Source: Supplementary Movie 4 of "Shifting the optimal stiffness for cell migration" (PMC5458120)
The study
The authors build a computer simulation of a migrating cell, in which myosin motors pull on actin filaments and adhesion "clutches" link the actin to the substrate. They compare it with measurements of migration, shape, traction and actin movement in cultured cells on polyacrylamide gels of different stiffness.

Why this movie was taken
Actin movement was mainly measured in cells expressing EGFP-actin; label-free movies were added as a check on whether the fluorescent protein affects the measurement. This one shows a U251 human glioma cell on a 4.6 kPa polyacrylamide gel (gels for cell culture were coated with type I collagen). No drug treatment is mentioned for this movie. It is a single phase-contrast panel with no fluorescent marker; grey levels reflect optical phase differences, not a specific protein. Whether this cell carries EGFP-actin is not stated. Frames are 2 s apart for 3 min; the printed clock runs from 00:00 to 03:00 (min:s). Scale bar 20 µm.

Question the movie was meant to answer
What, if anything, can be seen of actin movement near the cell edges by phase contrast alone, without fluorescent actin?

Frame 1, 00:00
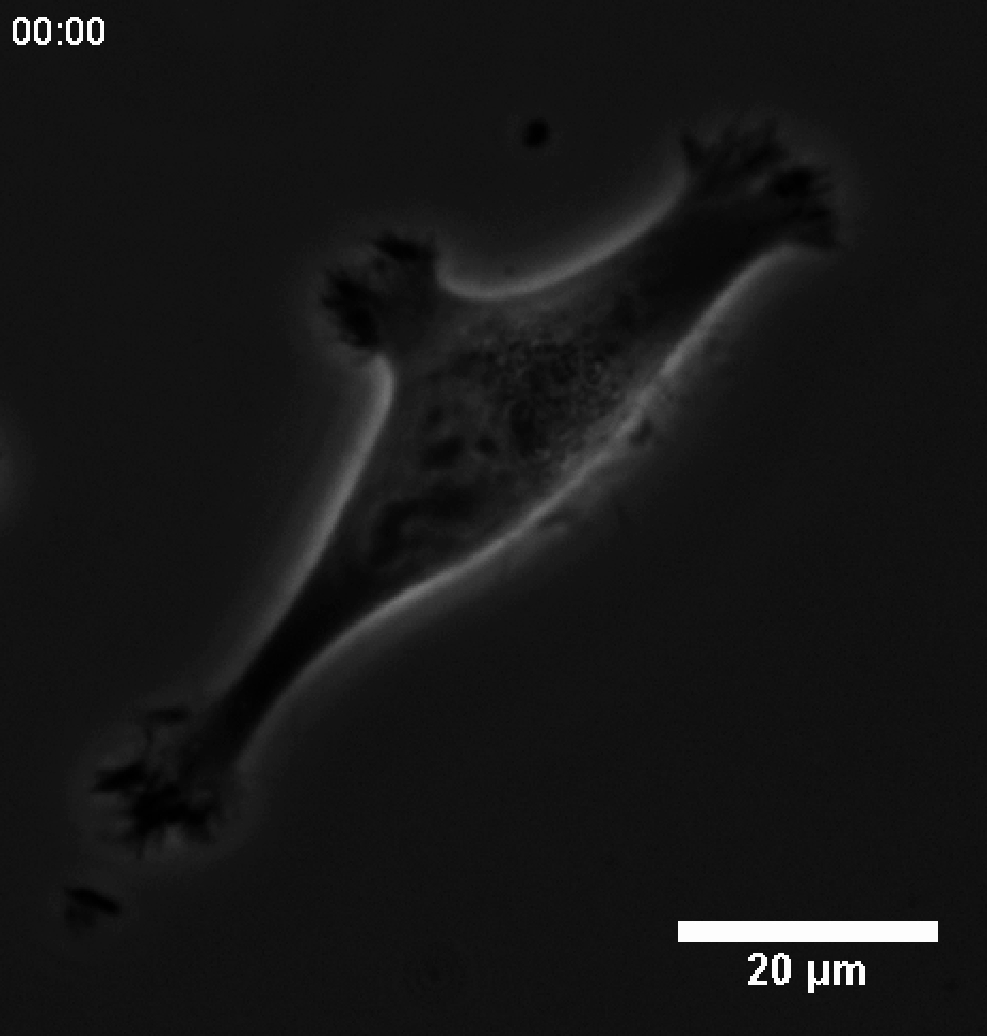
This U251 glioma cell is anchored to the gel at three protrusions: two at opposite ends of its long axis and a shorter one on its flank. Between them, the smooth, inward-curving edges suggest a contractile cortex under tension, pulled between adhesive ends. The granular region in the cell body is probably organelles around the nucleus.

In migrating cells generally, actin polymerises against the membrane at such ends while myosin II pulls the filaments inward. Integrin-based clutches link the moving actin to the collagen-coated gel, so engaged clutches slow this retrograde flow and transmit traction. Each protrusion therefore competes with the others, and substrate stiffness influences how long clutches hold before they fail.

Each protrusion now ends in a fan of dark, jagged folds and spikes, probably actin-rich ruffles and ribs, where local thickness or density retards light. An isolated dark patch beyond the long, narrow protrusion could be a fold on a lamella too thin to resolve, or material left on the gel.

A single frame shows no flow and does not say which end leads. The test is whether these dark features move inward from the edges; if they do, phase contrast would report moving folds or dense structures, and actin flow only by inference.

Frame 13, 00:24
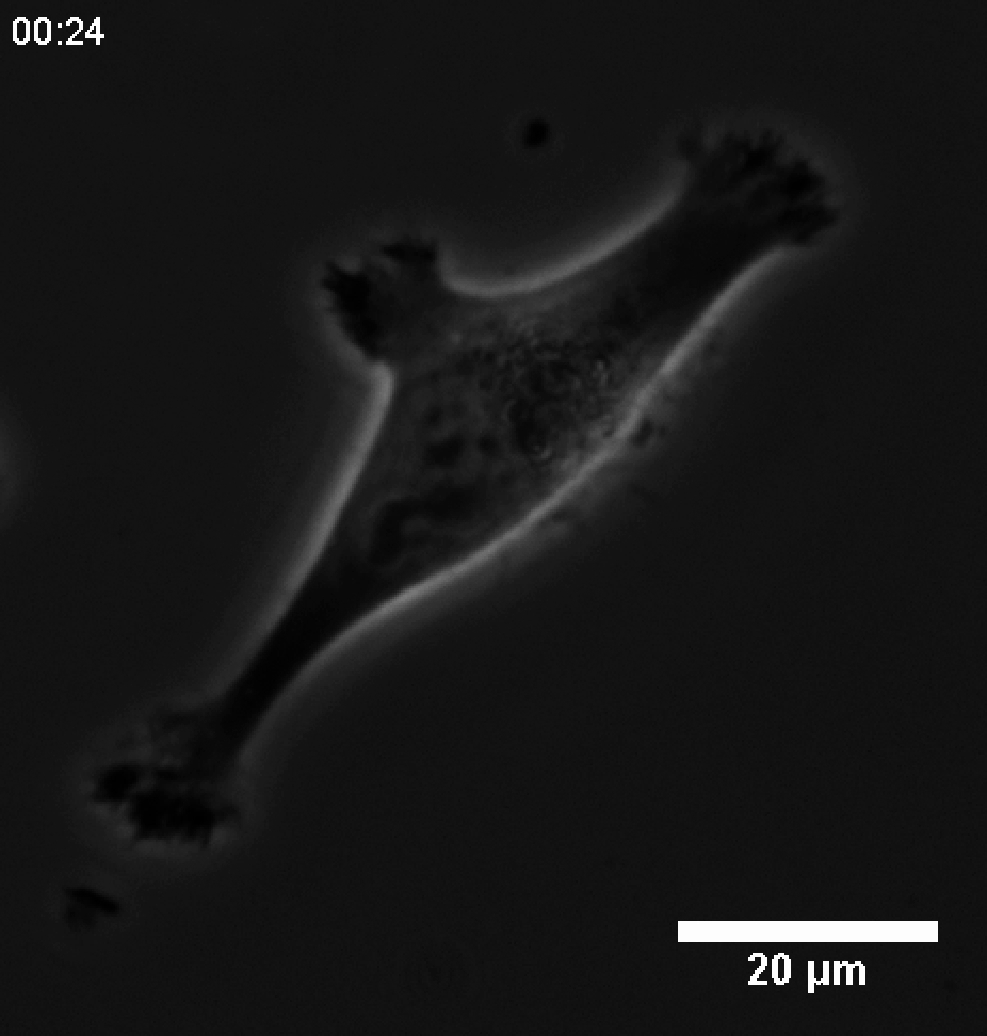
The cell is rebuilding its three protrusive ends while the rest of it holds still. At the tip of the long, narrow protrusion, the separate radiating spikes merge into a denser band with a shorter fringe, and the thin streak along its side fades. The gap between the folds in the broad opposite end partly fills in. On the flank protrusion the outer folds compact, and its two main clumps stay separate.

Followed continuously, several dense folds at the narrow end drift toward the shaft by roughly a micrometre in these 24 s, at tens of nanometres per second, while the fringe at the edge is replaced. Actin assembly at the edge with myosin pulling from behind would move material this way. A tilting ruffle could add to single changes, but hardly explains a shared inward drift.

The concave sides and overall span barely change, so the opposing pulls appear nearly balanced and no end clearly leads. Granules in the cell body rearrange locally, consistent with organelle movement. The isolated patch stays in place, which makes a flowing fold less likely and favours something fixed to the gel or firmly adherent.

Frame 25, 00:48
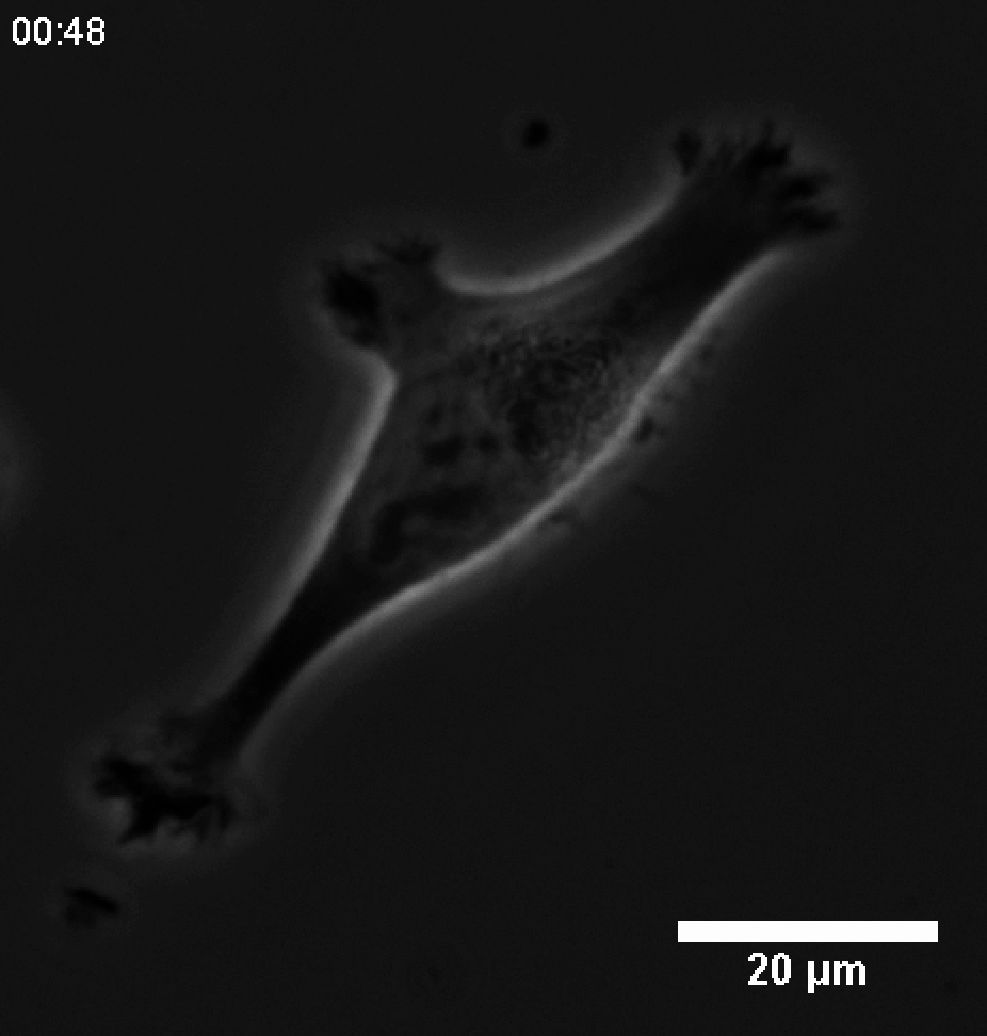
The narrow end shows retrograde flow while the cell itself stays put. Dense folds there travel toward the shaft without a break, at about 50 nm/s, or a little over a micrometre in this interval. As they go, two dense masses join into an irregular band and the broad outer fringe thins to a few spikes, yet the outermost spike stays near the old edge. Material is therefore moving inward behind an edge that holds its position, which suits actin assembling at the membrane as fast as the network is carried back. Loss of outer material alone would not make the same folds slide steadily.

The broad end separates into distinct fingers with clefts between them, and a dense clump sharpens at its inner corner; inward drift is less consistent there in this interval. On the flank protrusion, one clump compacts while its neighbour breaks into faint spikes.

Because these changes occur without a shift in the tensioned flanks, local edge turnover probably leaves enough adhesion at each end to hold the load.

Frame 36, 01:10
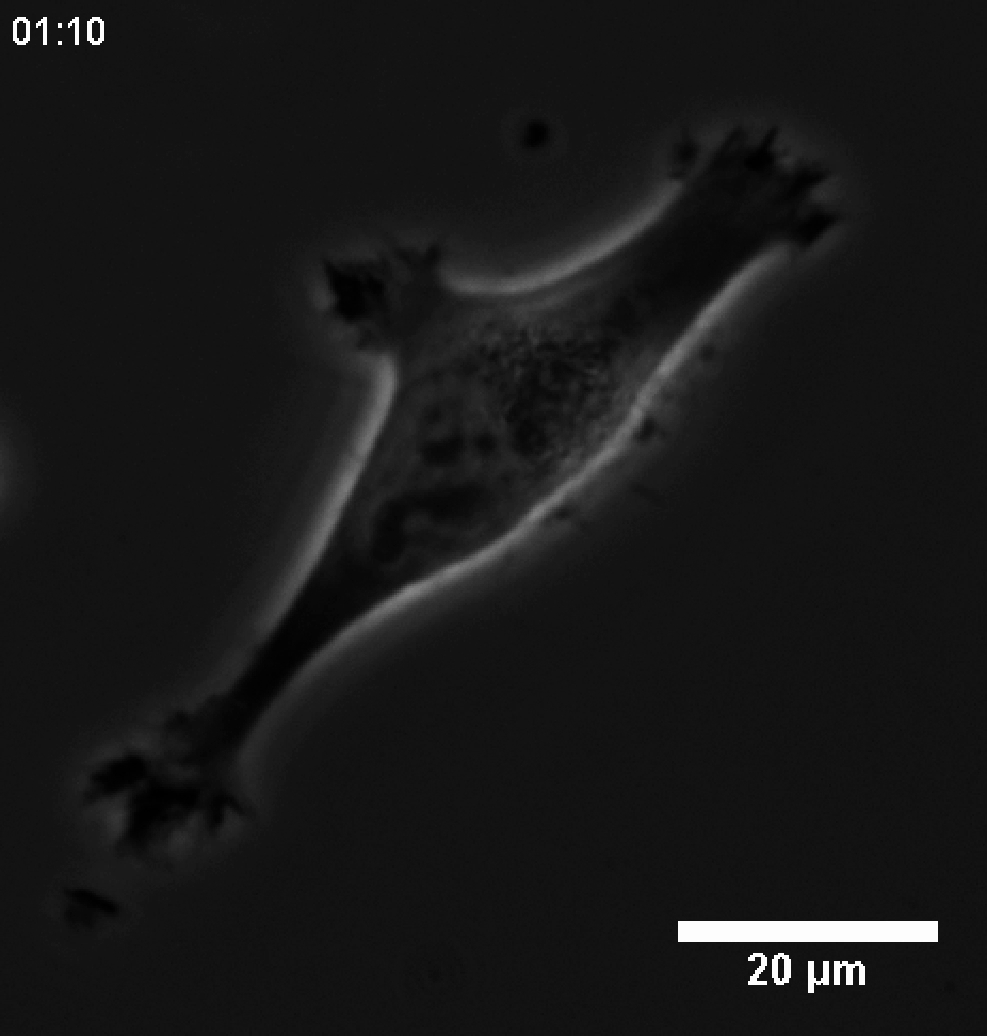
The cell continues to turn over its three adhesive ends while its overall span holds, but the balance shifts locally at the flank protrusion. There the trailing side of the dense clump thins to faint spikes, leaving a compact, jagged mass. The adjoining concave edge rounds and creeps about a micrometre into the protrusion's base. A few clutches probably let go there, letting cortical tension straighten the margin, though folds flattening could contribute.

At the narrow end, flow and protrusion run together. The dense material seen earlier keeps sliding toward the shaft at about 50 nm/s, and some folds have now been followed inward for 2–3 µm in all. Meanwhile spikes at the edge extend outward by roughly a micrometre on both sides, so the band seems to split and spread. New actin probably assembles in front faster than the older network is carried back. The broad end fills some clefts between its fingers, and its inner-corner clump fades, without a clear advance.

Phase contrast thus reports a traceable retrograde movement of dense folds here, although it cannot name the molecule.

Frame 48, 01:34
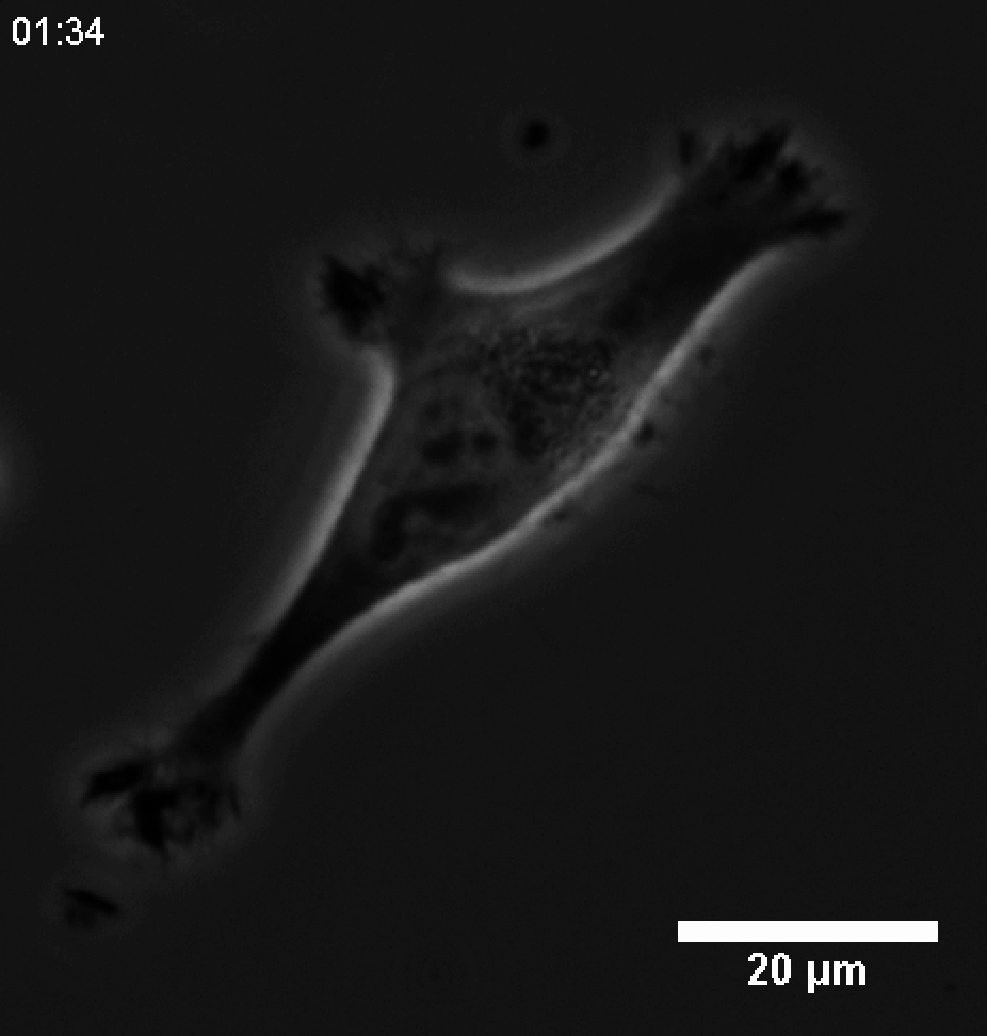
The cell keeps its three-way grip while actin-rich folds at its ends reorganise, with protrusion and loss side by side. At the broad end, the outermost clump on the convex flank draws out into a tapered finger, its tip advancing by under a micrometre, while the neighbouring spikes blunt and their dense material lies farther inward. Other folds at this end can be followed inward at roughly 40 nm/s, so the finger probably grows by local polymerisation outpacing a backward flow that continues beside it. A flattening or tilting fold could mimic the finger, but not the steady drift.

At the narrow end, the lobes beside the shaft fade and leave a smoother margin, so they were probably transient ruffles. One outer mass lengthens into a blade, and the others thin into finer ribs with gaps between them; inward drift is slower and less uniform here than before. The flank protrusion loses definition in its weaker clump but keeps its dense one, whose folds also drift little.

The concave margins barely move, so the slight edge retreat at the flank does not develop into detachment.

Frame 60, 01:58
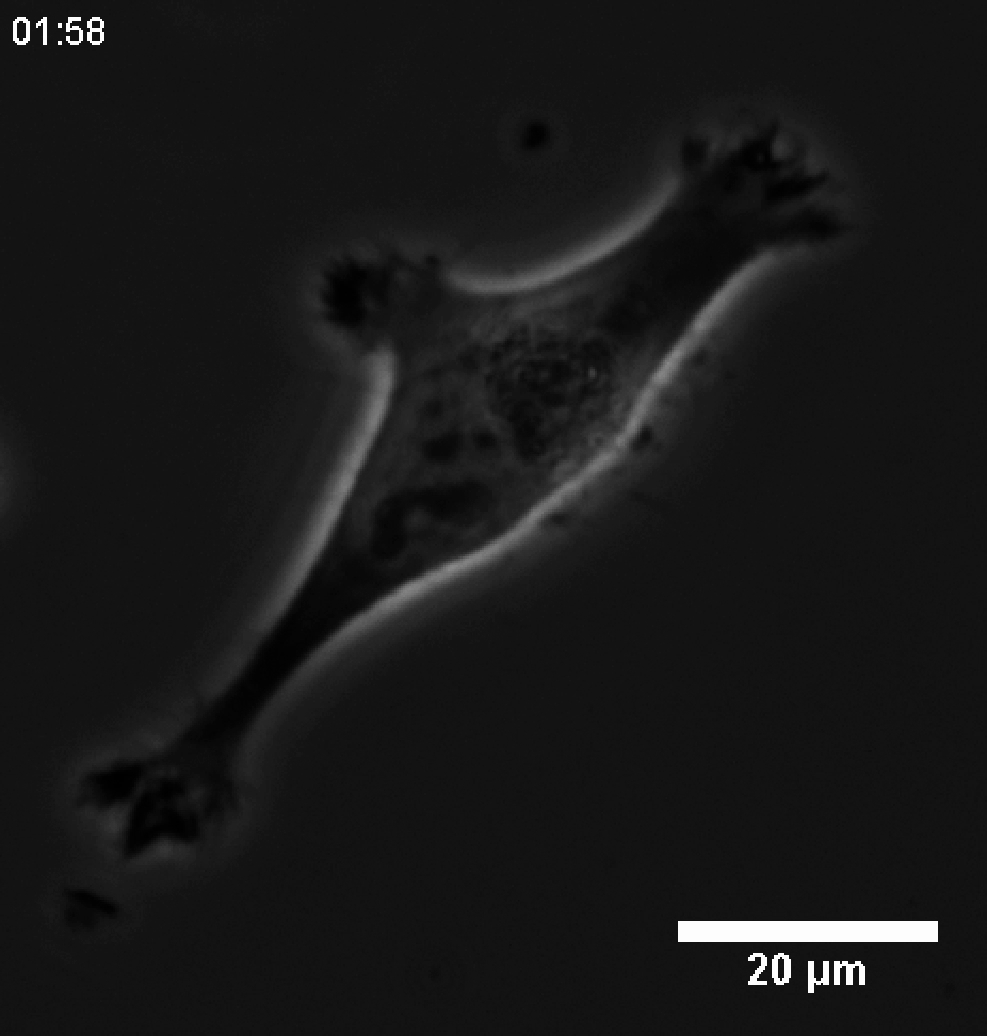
The cell keeps its three anchors under load while dense folds at the narrow and broad ends stream toward the cell body. At the narrow end, fresh ribs fan out at the front of the central mass and then condense into a compact, two-pronged wedge, while folds behind them slide inward at about 50 nm/s. That is the pattern expected where actin assembles at the edge and the older network is carried back, by myosin pulling or by the push of assembly itself. The fine ribs on one side fade.

Flow is weakest on the flank protrusion, where many folds of the dense clump hardly move. Its clutches may be gripping more firmly there, which would slow the flow, though weaker assembly would look the same. The faint spikes of its weaker clump give way to small dense nodules nearer the base.

At the broad end a neighbouring finger sharpens between reopened clefts, while the earlier tapered finger blunts and fades and the inner-corner clump grows fainter and broader.

The concave margins hardly move, so this turnover still costs the cell no anchor.

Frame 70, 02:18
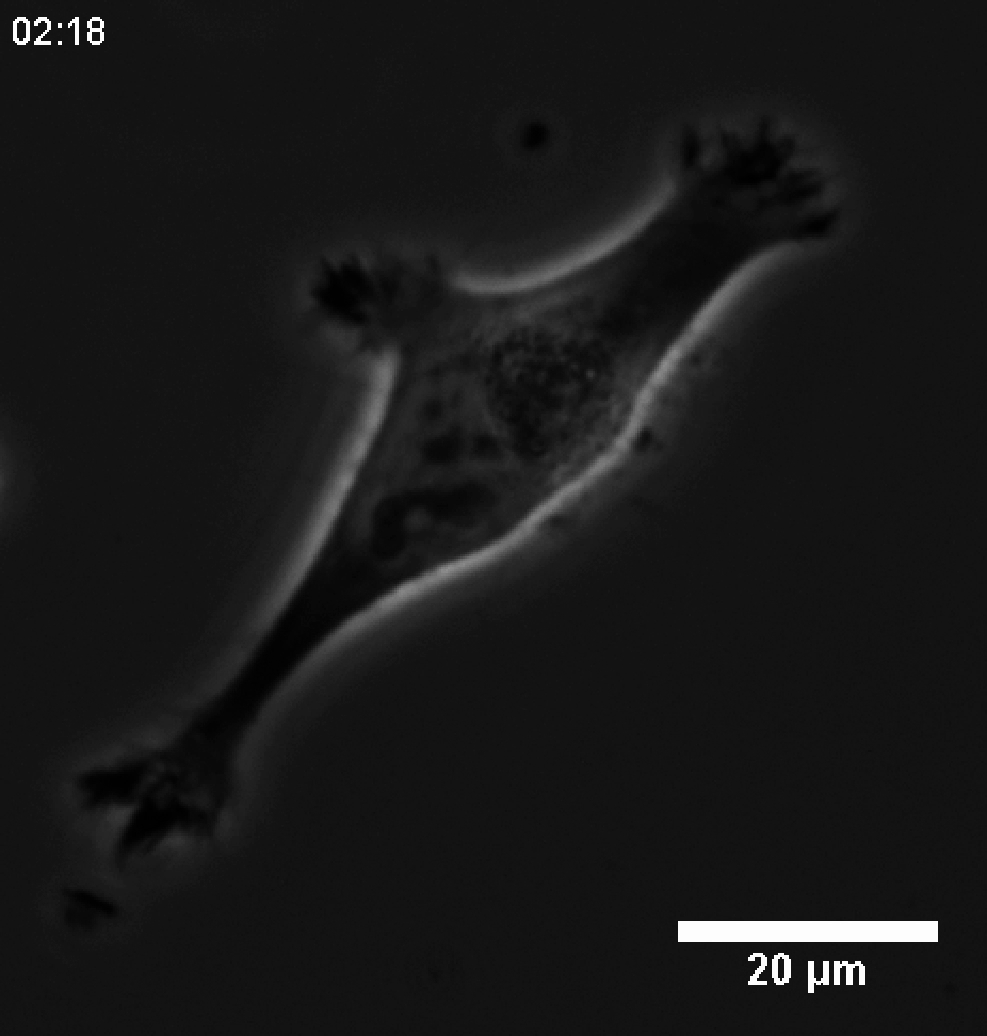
The cell keeps renewing its grip, with protrusion at one anchor beside shortening at another. On the flank protrusion, the compact dense clump sprouts short fingers and its outer edge advances by about 0.7 µm. Local actin assembly probably outpaces inward movement there, because folds behind the edge have resumed drifting toward the base at 30–40 nm/s. A dense fold has peeled off the back of the clump, and the neighbouring nodules fade into faint streaks.

At the broad end, the finger on the convex flank shortens slightly into a dense stub as the margin behind it smooths; inward pull, lost tip adhesion or a folding tip would each explain this. At the narrow end, the two-pronged wedge reshapes into a pointed blade while the fringe on one side recedes.

The cell body also changes shape. On the side opposite the flank protrusion the margin has become angular beside a dark spot, standing about 0.5 µm outside its starting line, while the stretches to either side lie 0.3–0.5 µm inside theirs. A local attachment holding one point against a tightening edge could do this.

The overall span holds, so these unsynchronised changes look like local control within a balanced cell.

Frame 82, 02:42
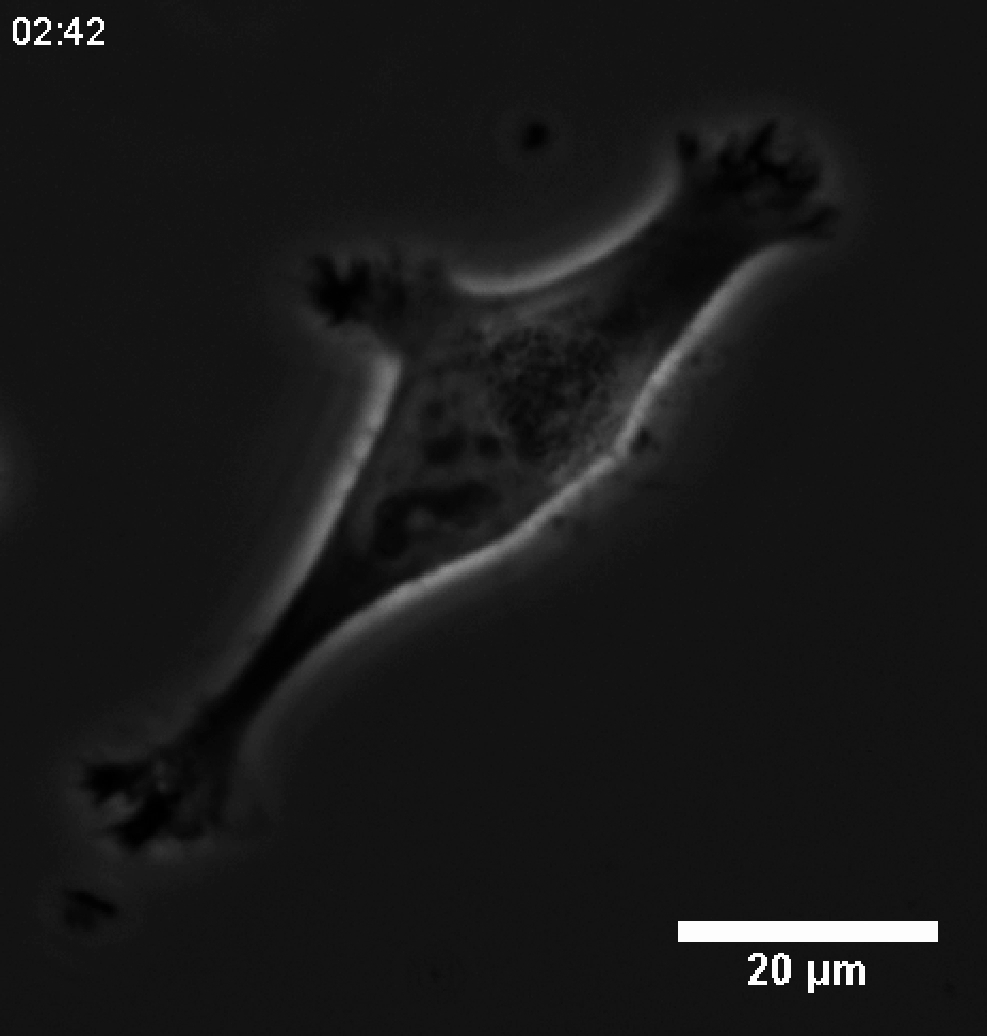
The cell keeps all three anchors while dense material at its ends divides into shorter, separate folds, mixing protrusion and retraction within one end. At the narrow end, the pointed blade retracts by about half a micrometre and blunts into a lobed mass, and its neighbour splits into short fingers across a widening cleft. Folds there still move toward the shaft at about 40 nm/s, so the tip probably shortens because assembly at its front has slowed while inward transport continues, though a toppling ruffle could contribute.

On the flank protrusion, the edge gains about another half micrometre as the clump divides into lobes, so the local assembly was more than a momentary flicker. The dense fold behind it drifts on toward the base. Faint material between the clump and the concave edge clears, perhaps as folds flatten or weakly held membrane withdraws. At the broad end, one outer finger becomes more distinct, while the dense stub on the convex flank thins into faint spikes.

The nearly unchanged span again suggests balanced traction. Phase contrast follows these folds inward in successive 2 s frames, so backward flow beneath changing edges remains visible.

